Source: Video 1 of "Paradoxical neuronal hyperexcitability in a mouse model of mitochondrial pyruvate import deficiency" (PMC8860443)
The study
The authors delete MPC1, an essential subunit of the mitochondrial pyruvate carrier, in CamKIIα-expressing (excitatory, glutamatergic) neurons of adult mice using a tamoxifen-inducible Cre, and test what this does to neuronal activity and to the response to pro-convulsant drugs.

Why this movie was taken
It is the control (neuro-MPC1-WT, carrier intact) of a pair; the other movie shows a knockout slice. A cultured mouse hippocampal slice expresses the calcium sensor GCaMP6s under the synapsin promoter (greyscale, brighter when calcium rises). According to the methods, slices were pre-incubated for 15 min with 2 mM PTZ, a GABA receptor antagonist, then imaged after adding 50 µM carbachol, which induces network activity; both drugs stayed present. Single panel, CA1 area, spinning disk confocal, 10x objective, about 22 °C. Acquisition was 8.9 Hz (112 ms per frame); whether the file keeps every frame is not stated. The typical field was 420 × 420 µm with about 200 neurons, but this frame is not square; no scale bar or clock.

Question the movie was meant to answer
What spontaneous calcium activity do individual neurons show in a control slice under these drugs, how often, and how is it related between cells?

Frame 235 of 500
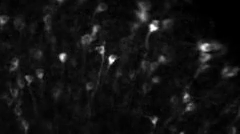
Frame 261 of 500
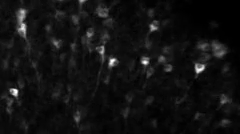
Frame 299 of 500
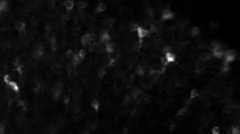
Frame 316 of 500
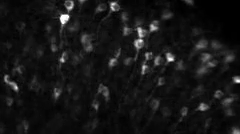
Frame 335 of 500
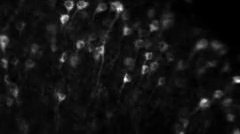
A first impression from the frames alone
One neuron switches from hardly visible to persistently elevated for the rest of the movie. Seen: this neuron is not distinct in sampled frames 1-186. It is very bright with its curved process at 229-271. A soma with the same position and similar outline can then be picked out in most later samples (314-343, 371-401, 414, 457, 485, 500), at lower and varying brightness. My notes treated it as two bursts and missed the long aftermath. Typical events here last about 17 frames. Known: muscarinic activation can produce lasting depolarization and persistent firing in CA1 pyramidal cells. Inference: the first strong burst may have moved the cell into a tonic firing state, or left it with raised resting calcium. The touching neighbour could supply some of the later signal.

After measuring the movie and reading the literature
One dark neuron surges, then stays bright
In a drug-excited mouse hippocampal slice, one neuron that was dark for the first 45% of the movie surges four times and then holds raised, varying calcium to the end; why it does so cannot be told without an electrical recording.

What decides the cause is missing: there is no voltage record and no blocker, and neither can be had from the movie. What can be said is what the calcium does in one control neuron.

For the first 192 frames its place in the CA1 field is dark, about 6 grey levels above local background. At frame 226 soma, ring and curved process light together and approach saturation within a few frames. Three more surges follow. Before the last, near 302, the signal falls to 34, close to its old floor of 11. After that it never drops below 61 and ends the movie about 69 above background. The late image is this cell's own: correlation about 0.9 with its burst image, against -0.08 early. The ring follows the soma (r 0.98, ratio 0.41-0.44), so it is most simply part of the cell. The observation holds, but the lasting state follows the fourth surge, not the first.

The KO movie fits the published raster at 0.556 s per frame. If this movie shares that clock, the raised state lasts about 110 s, against about 9.5 s for a usual event.

It is rare. Among four WT candidates whose images were compared, only this one kept its shape. Four other WT cells turn repetitively active after a large first surge, but three of them touch their old range again. In the knockout slice (8,176) is a clear second case and (59,201) a likely one, so the behaviour is not limited to the control.

A persistently active state is my favoured cause, at about even odds. The signal varies, and in six KO cells it fell after 17 of 25 network bursts, regrowing in two. Against this, some of the focal cell's rises coincide with neighbours, its plateau follows the field in part (r 0.45), the ring's centre is less dark late, and half of the KO mean dips are within the usual range. Slow calcium clearance and overlapping bursts remain open.

The source paper does not report it: traces return to baseline, rasters show onsets, and ends are half-decay times. The nearest known result is persistent firing of mouse CA1 cells in carbachol after a current pulse, over 30 s in 8 of 35. What is left as new is spontaneous entry, seen by calcium imaging, in a disinhibited slice. Patching such a cell while imaging, or adding TTX during the raised state, would separate firing from failed clearance.

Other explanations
1. Slow clearance or early calcium overload without extra spikes, ~0.3. For: near-saturating surges; slow last decay (35 frames to half); weaker ring contrast late; no switch-off before the film ends; known calcium plateau after in vitro status epilepticus. Against: ongoing variation; regrowth after dips in two KO cells.
2. Frequent overlapping bursts, so calcium never fully decays, ~0.15. For: 0.45 correlation with the field; WT cells (102,10), (98,76), (28,48), (97,127) become repetitively active after a first large surge, yet in 3 of 4 the later 5th percentile is no higher than the earlier 95th, so they do return to the floor. Against: the focal floor is about 10 times the earlier one.
3. Neighbour, out-of-focus cell, drift or focus, ~0.04. Against: own-shape r ~0.9 late, fixed ring ratio, stable registration. Some frames are contaminated.
4. Display scaling or compression, <0.01: other cells return to low floors in the same frames.

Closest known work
Nearest: PMC7072216 (opened, passages): carbachol-dependent persistent firing in mouse CA1 pyramidal cells, 8/35 for over 30 s. Same drug class, region and time scale; patch recording, current pulse, 34.5 C, no imaging. Left as new: spontaneous entry, seen by calcium imaging, in a disinhibited cultured slice.
PMC8009666 (opened, few passages; abstract): same phenomenon, intrinsic, reduced by noradrenaline.
PMC6005175 (opened, passages): calcium plateau after low-Mg status epilepticus; persistent rise, but over 20 min to a day and across cultures.
PMC6861217 (opened, search words not found; abstract only): cholinergic/mGluR plateau potentials in OLM interneurons.
PMC6593119 (abstract only): GCaMP6f population imaging of carbachol activity in slices.

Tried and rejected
NMF (14 components) split the cell and gave false zeros, so the requested unmixing was not achieved; the shape correlation replaces it. A dim step before ignition is not a shared precursor: its image did not match in the six other candidates (r -0.8 to 0). An automatic long-run count (5/222 WT, 17/171 KO, runs of 100 frames or more) is fragile: it broke the focal run at 347 and picked up bursting and mixed ROIs, so it is not used to compare genotypes. My first draft grouped four WT bumping cells with this one and cited an intact ring; the counts in a check and the tables in a check do not support either. One slice per genotype.

